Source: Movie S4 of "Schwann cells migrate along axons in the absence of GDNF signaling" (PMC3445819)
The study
The authors explant superior cervical ganglia (SCG) from mouse embryos (E15.5 to E18.5) onto a three-dimensional rat-tail collagen matrix, add nerve growth factor (NGF) so that axons grow out, and follow Schwann cells on those axons. They test whether signalling by the growth factor GDNF matters for Schwann cell migration, using a chemical inhibitor and GDNF knock-out mice.

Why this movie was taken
It shows an explant given PP2, a compound that inhibits Src kinases and Ret kinase, both used in GDNF signalling. PP2 (5.3 µM) was added at day in vitro 3, when axons had already grown out and Schwann cells were already on them; imaging also started on day 3. A separate movie, S3, shows the untreated control. Single panel, transmitted light, greyscale, with no fluorescent marker. One frame every 10 min, 96 frames; no clock is printed. Culture at 37 °C and 5% CO2. Scale bar 100 µm. The mouse strain is not stated for this movie.

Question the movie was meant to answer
How do Schwann cells on the axons behave over time when PP2 is added late?

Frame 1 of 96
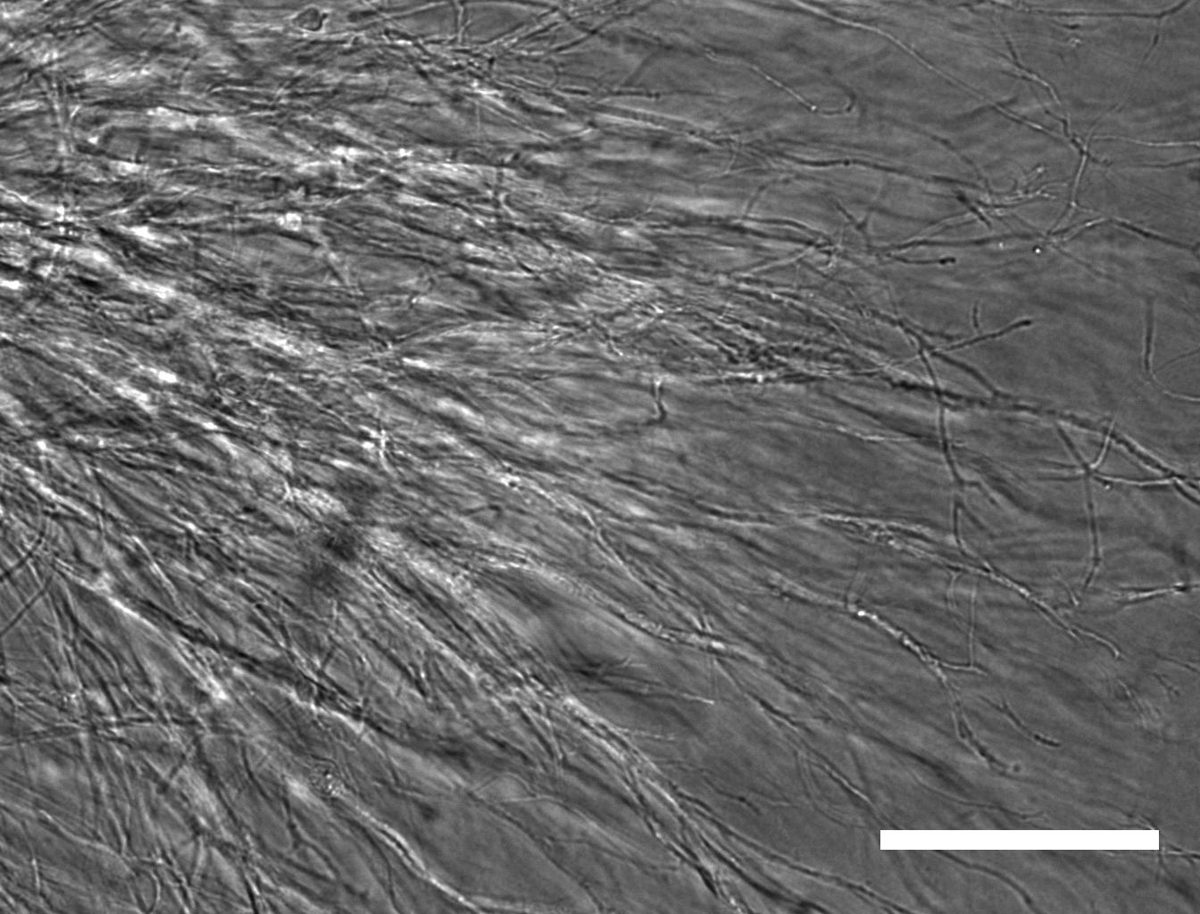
Sympathetic neurons of the superior cervical ganglion have sent a dense fan of axons into the collagen, sustained by NGF, which acts through the receptor TrkA. Near the ganglion, which lies outside the field, axons overlap in many layers; farther out they gather into bundles, and then thin to single fibres and branches with free-looking ends in nearly empty gel.

Schwann cells use these axons as their track. In such explants the axons grow out first and a wave of S100-positive Schwann cells follows them from the ganglion toward the periphery [PMC3241675]. GDNF can signal to cells through Ret, or through GFRα1 with NCAM and the Src-family kinase Fyn. PP2 should block both, but Src kinases also serve integrin adhesion and motility generally, so a slowdown alone would not single out GDNF.

Elongated, granular swellings on several outer bundles are probably Schwann cell bodies already in place, as expected with late drug addition; without a marker, varicosities or bundled axons could look similar. The axon tracks look continuous, with no widespread beading or fragmentation, so the substrate for migration is intact at the start. One frame cannot show whether the cells are moving or whether PP2 has acted yet.

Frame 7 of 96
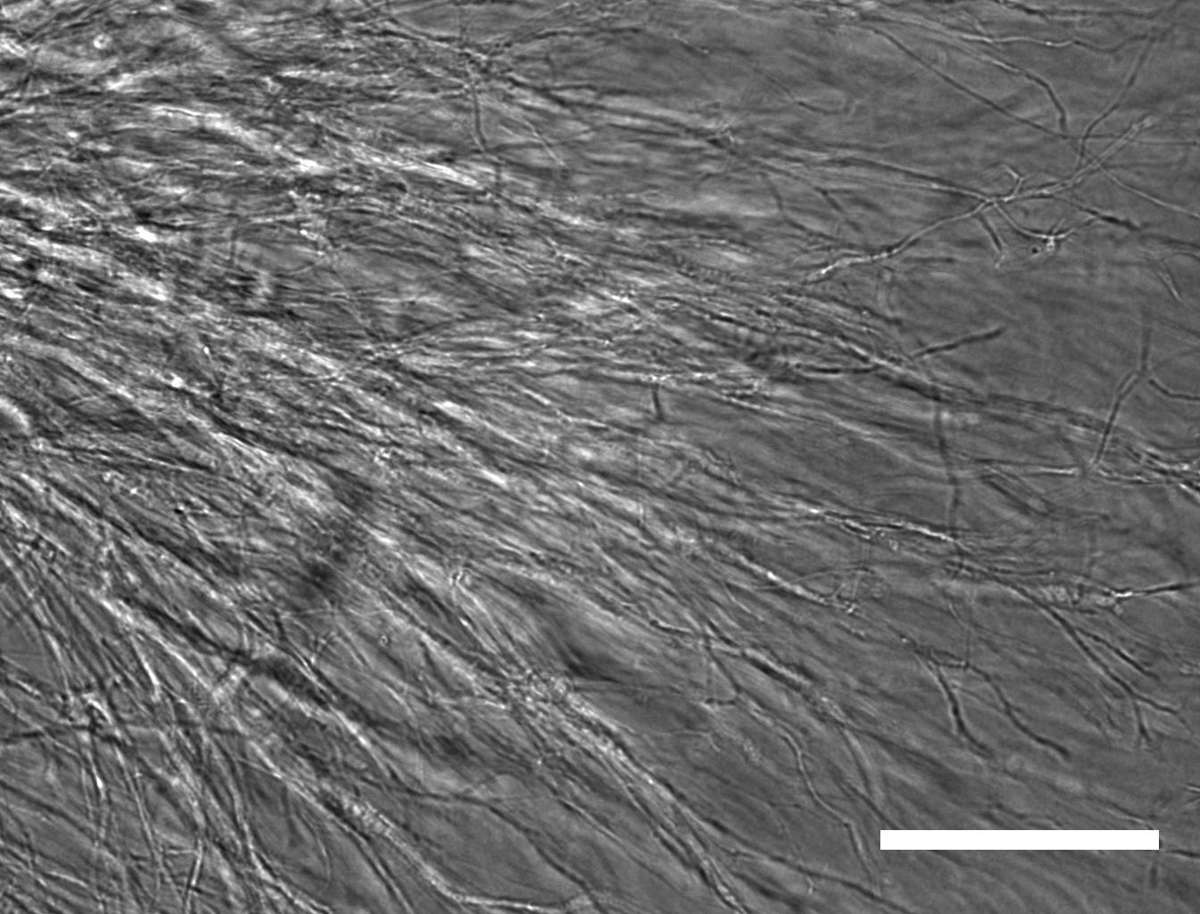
Over this hour the outgrowth stays modestly active: sympathetic axons are still exploring the gel, with no sign that PP2 has stopped them outright. A fine fibre on the lower flank of the fan lengthens by a little under 10 µm, which suggests growth cone advance, probably driven by NGF–TrkA. A side branch in the outer middle fan shortens gradually by about 10 µm, so extension and retraction coexist. A long straight fibre near the upper edge appears within 10–20 minutes beside a short forked ending that is still there, so it came into focus rather than grew.

The probable Schwann cell on the middle outer bundle changes outline but stays roughly in place, with no clear travel along its axon. Normal Schwann cells also pause, so an hour of little movement cannot be credited to PP2. Granular stretches elsewhere come and go as focus shifts, so they are not evidence of arrivals or departures. The axon tracks remain continuous, so lost substrate does not explain this cell's lack of travel.

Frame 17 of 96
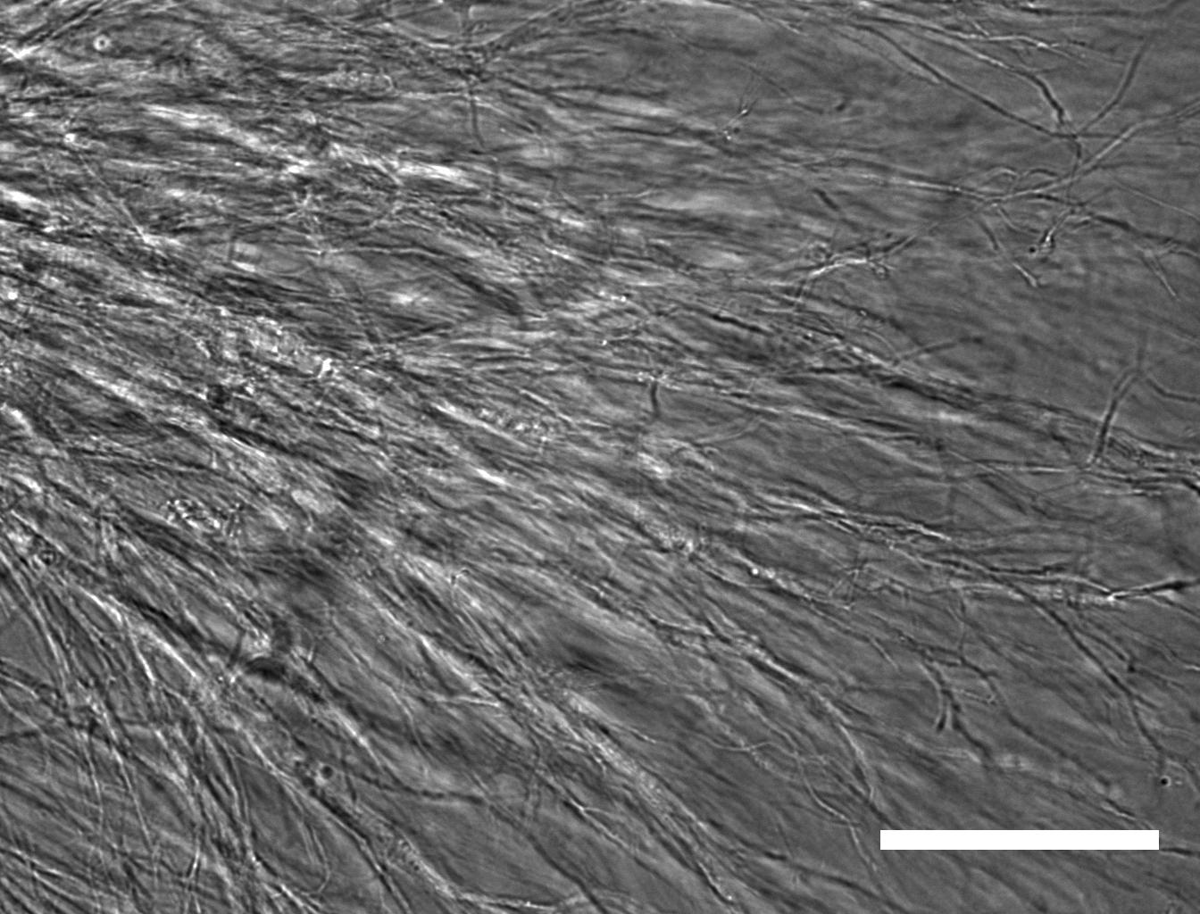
A probable Schwann cell is travelling outward along axons in the middle of the fan. A broad refractile swelling shifts step by step along its strand, by nearly 30 µm in these 100 minutes (about 16 µm/h), while the axons around it stay put. A cell body sliding along its track under actomyosin and adhesion turnover would do this; a focus shift would not produce steady displacement. It lies slightly out of focus and carries no marker, so its identity remains probable. If it is a Schwann cell, PP2 has not stopped its migration.

Other cells, deep in the dense proximal fan, change without travelling. Over the second half of the interval, coarse, refractile granularity builds up in two patches near the ganglion. Schwann cells rounding as they lose grip on the axons, normal cells rising into focus or collecting vesicles, or early cell death would all look similar, so I would hold any reading until the patches persist or spread.

Axon tips remain active: one branch below the upper crossing lengthens by roughly 15 µm. The main bundles remain continuous, so neither the movement nor the granularity reflects general axon breakdown.

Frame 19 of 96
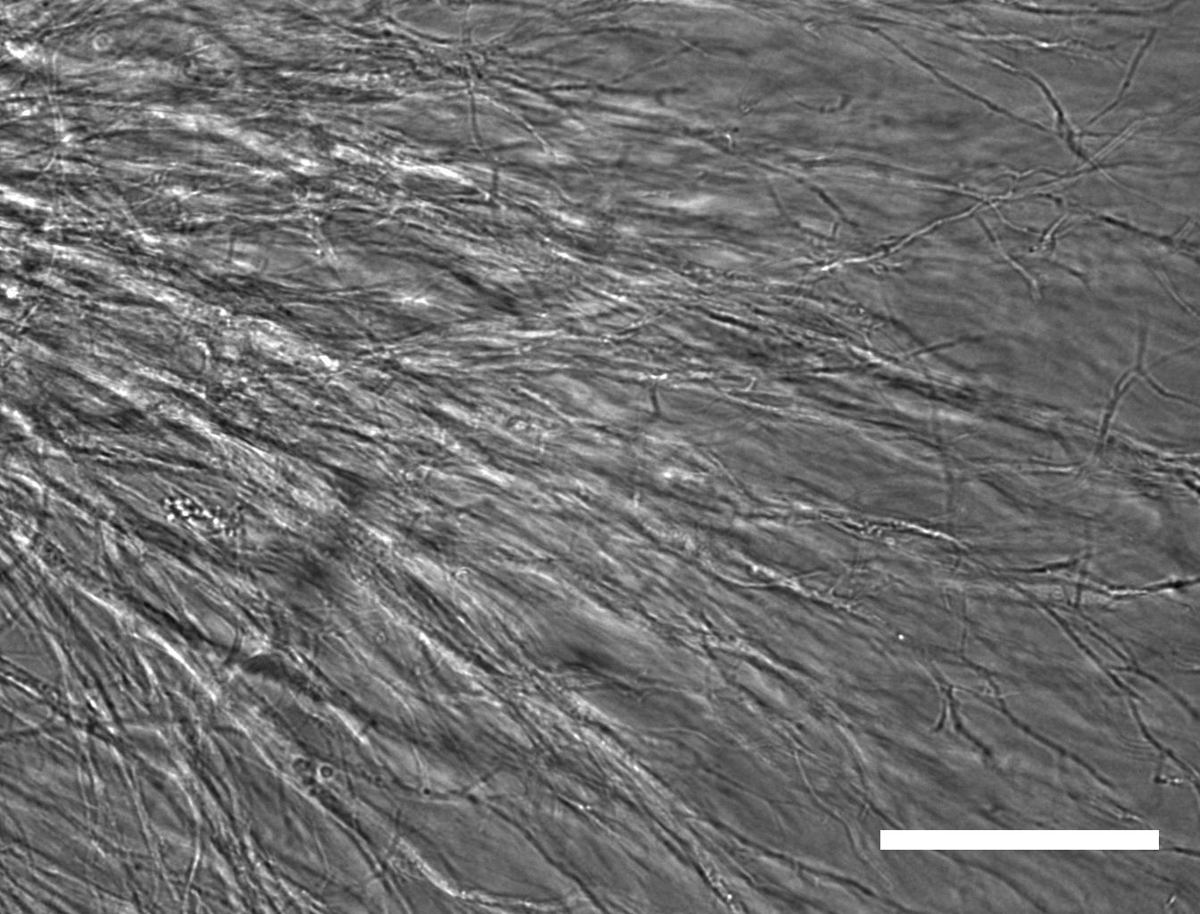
The cells among the proximal axons show no convincing travel over these 20 minutes, and one of the two granular patches now looks more like a real, stationary cell change. In the patch nearer the lower side of the dense fan, refractile granules form a compact cluster about 25 µm long that stays in place. This is probably one cell, or a small group, filled with vesicles or vacuoles. A stressed or dying cell, or a Schwann cell or macrophage that has engulfed debris, would all fit, and PP2 need not be the cause.

The other patch loses much of its coarse texture when the focal plane jumps in the last 10 minutes, which weakens my earlier suggestion that several Schwann cells were losing their grip on axons. The same jump probably explains round bodies sharpening on the lower bundle and outer branches appearing, so I would not call these arrivals or growth. The main axon bundles remain continuous.

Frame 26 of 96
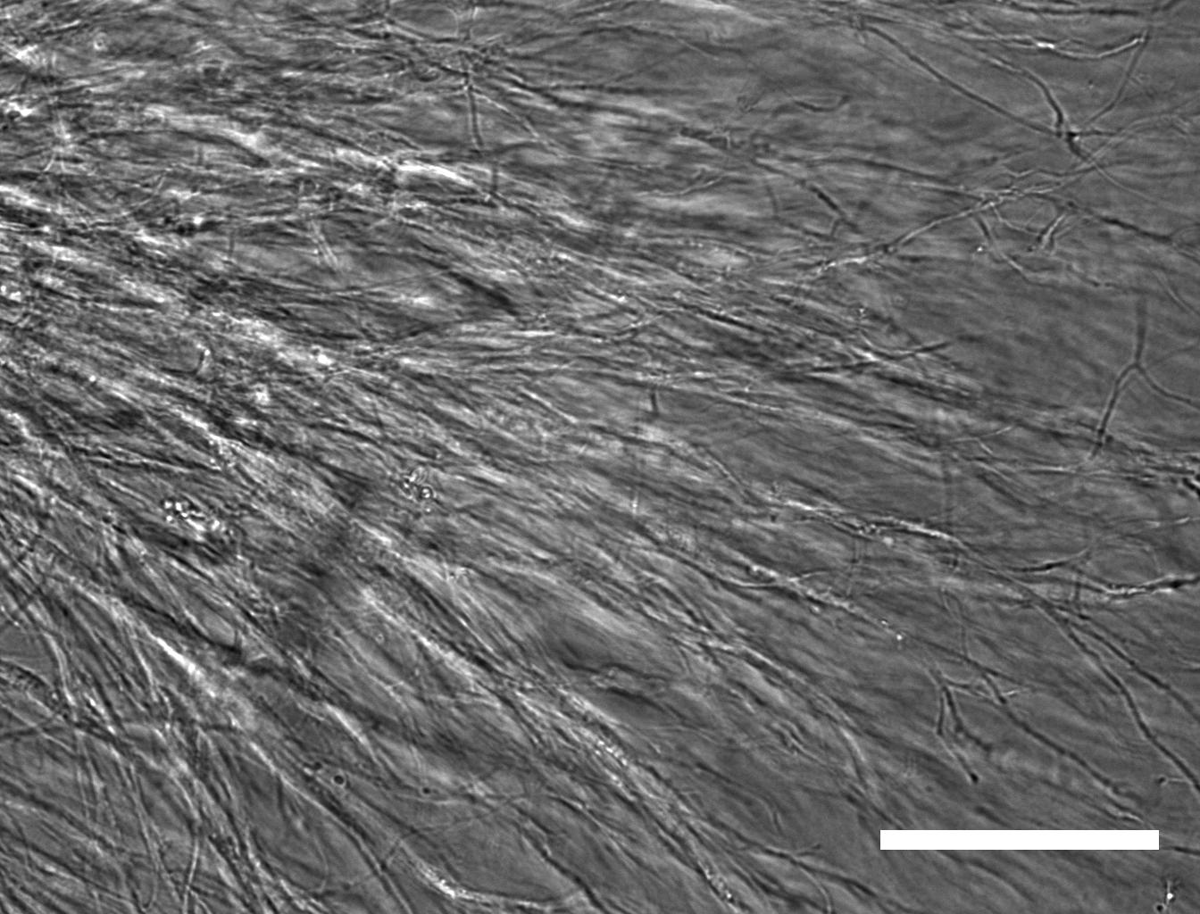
A second cell, or small group of cells, among the proximal axons now shows the coarse granularity of the first. About 75–80 µm from the original cluster, on the side away from the ganglion, refractile granules emerge early in this 70-minute interval and form a patch about 15 µm across. The first cluster persists in place, so the second is not that cell having migrated. Vacuolation, blebbing during early death, or phagocytosis of debris could explain both; Schwann cell identity and a PP2 effect remain guesses, and focus may have helped reveal the new patch.

Neither cluster travels, but on the axons in the middle of the fan a refractile swelling shifts outward by about 20 µm, close to 20 µm/h. It is probably a Schwann cell body migrating along its bundle, so PP2 has left this cell motile. Meanwhile, one prong of a forked fibre in the outer fan reaches roughly 20 µm farther into the gel, consistent with growth cone advance, and main bundles stay continuous. PP2 has not broadly halted the axons either.

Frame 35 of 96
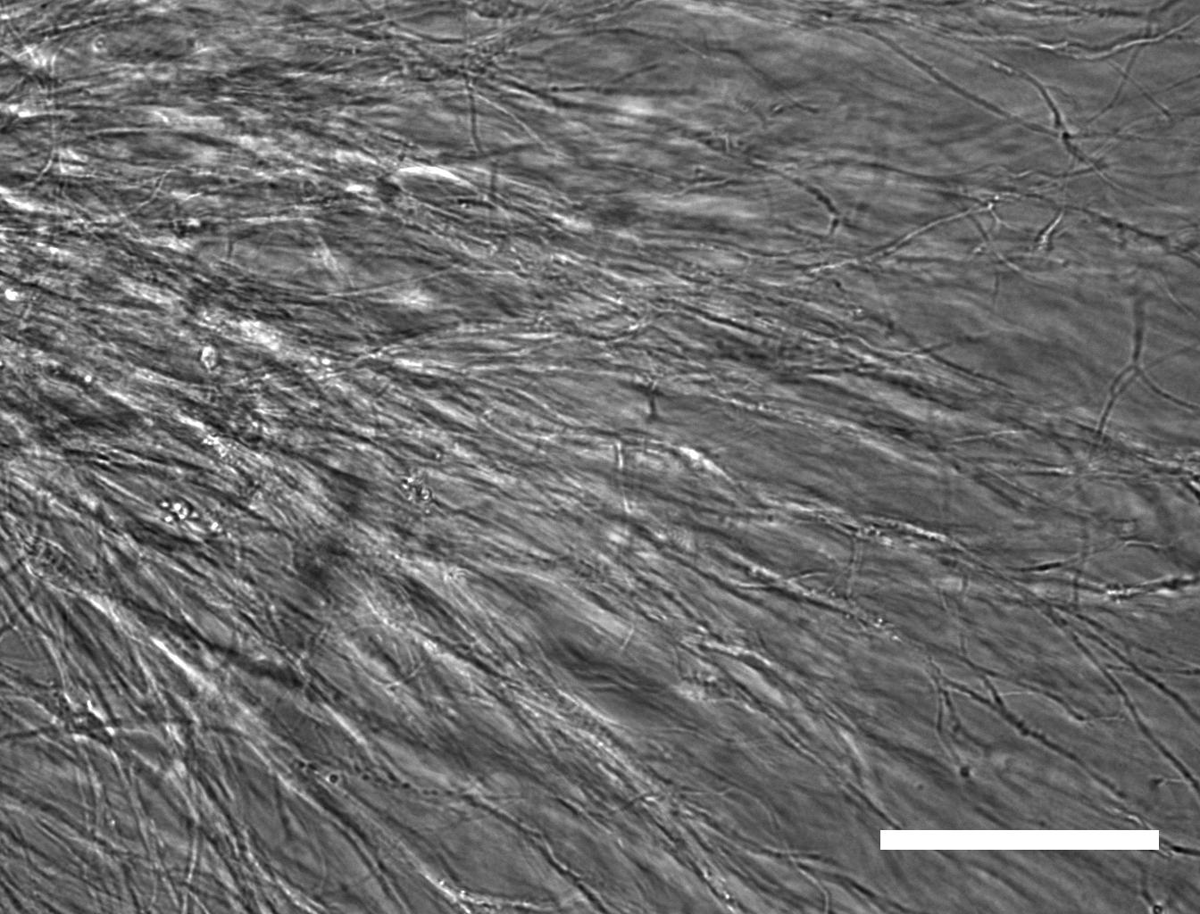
A probable Schwann cell moves outward along a middle bundle. Its body, already a bright swelling at the start of this 90-minute interval, advances about 20 µm and becomes more refractile as it goes, as a soma thickening while it is drawn along the axons would. The speed is near 14 µm/h. The steady displacement along one bundle, with neighbouring axons fixed, makes a focus effect unlikely.

Nearer the ganglion, a small structure swells and rounds up. It begins as a thin, curved profile and becomes an oval refractile body, roughly 8 µm long, over about 20 minutes near the middle of the interval, then stays in place. It could be a contracting cell, a bleb or vacuole, or a local axonal swelling; nothing ties it specifically to PP2.

The two earlier clusters hold their positions. The first now has fewer, coarser granules, perhaps from vesicles fusing or debris condensing. In the outer fan, a side branch beside the forked fibre appears to lengthen by 20 µm or more, and the main bundles remain continuous, so axons persist and probably still grow.

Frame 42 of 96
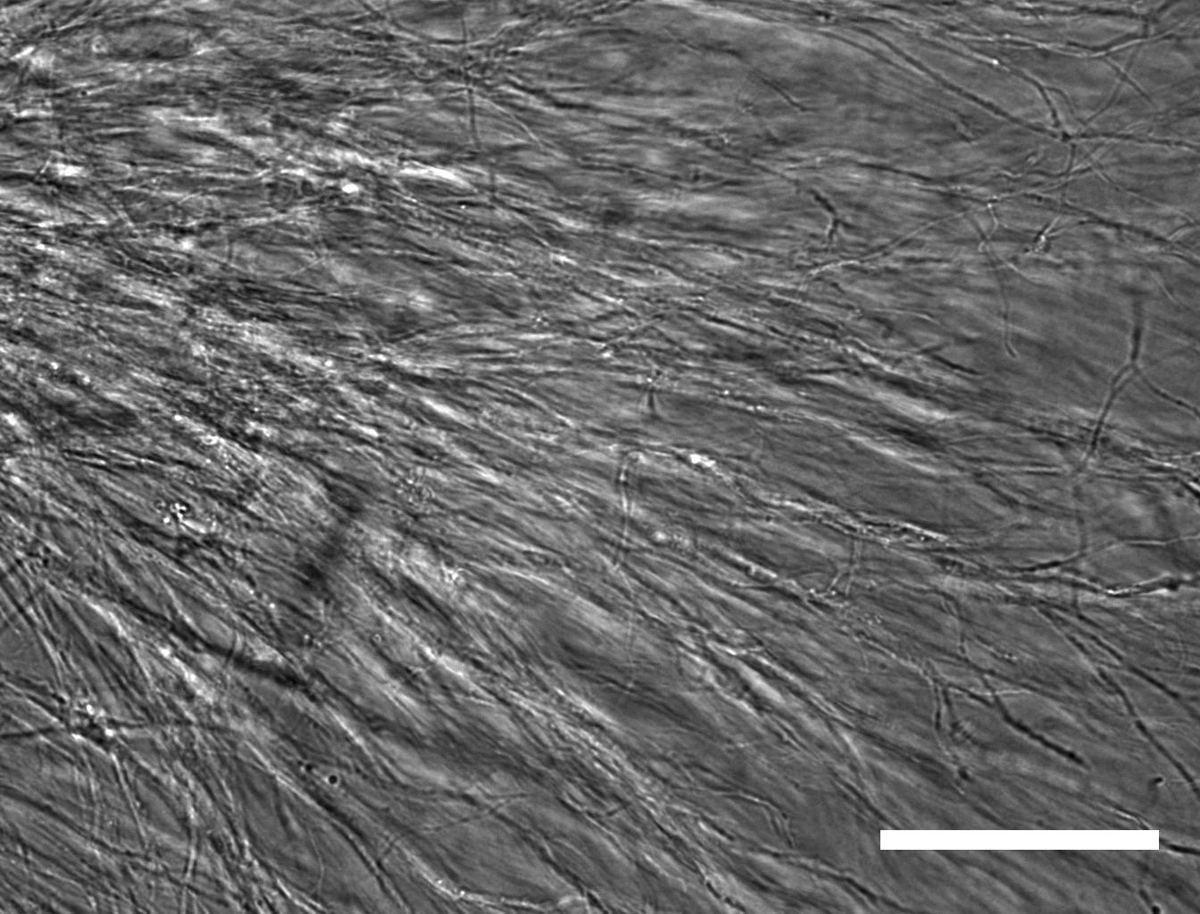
The small body that had rounded up among the proximal axons collapses again, so its swelling was transient. It narrows to a compact refractile remnant within about 20 minutes, while nearby structures stay sharp, and is barely recognisable by the end. A bleb or vacuole that retracts or empties fits this better than a cell committed to rounding up, as I had allowed, although late refocusing hides its final fate.

The two granular clusters stay in place. The first has fewer distinct granules and the second is fainter, perhaps from clearance or compaction of their contents, but defocus contributes. The swelling on the middle bundle becomes shorter and more compact without clear travel, as a Schwann cell body might if it drew in its processes; PP2 could favour this, but so could a normal pause.

In the outer fan, a branch below the upper crossing reaches roughly 20 µm farther, while the side branch near the forked fibre appears shorter or out of focus. The axons therefore remain dynamic, and their main bundles stay continuous.

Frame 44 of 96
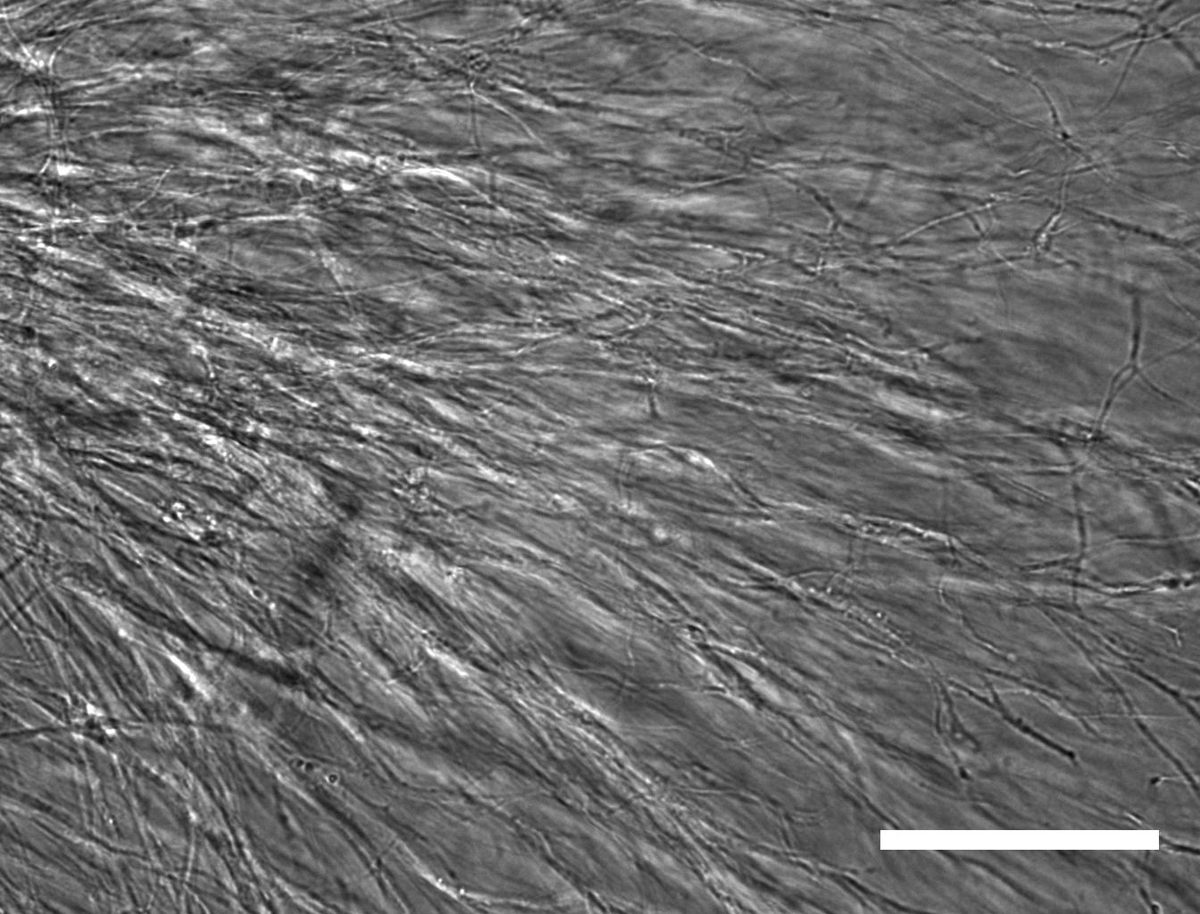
The cells among the proximal axons hold their positions over these 20 minutes, and no probable Schwann cell can be followed along an axon. The second granular cluster shows distinct granules again at its original site, so its earlier fading was probably defocus, not clearance of its contents as I suggested. The first cluster also persists, with its granules in much the same arrangement. Such stability fits long-lived vacuoles or retained debris, in cells that are neither dispersing nor breaking up quickly, but it does not identify them or tie them to PP2.

The swelling on the middle bundle stays in place and looks longer and flatter at the end. A Schwann cell re-extending its processes could do this, but the focal plane shifts in the last 10 minutes, so I would not call it spreading. The same shift probably hides the branch below the upper crossing, making its earlier lengthening less certain. The forked outer fibre shows no clear advance, while the main bundles stay continuous and still offer cells a track.

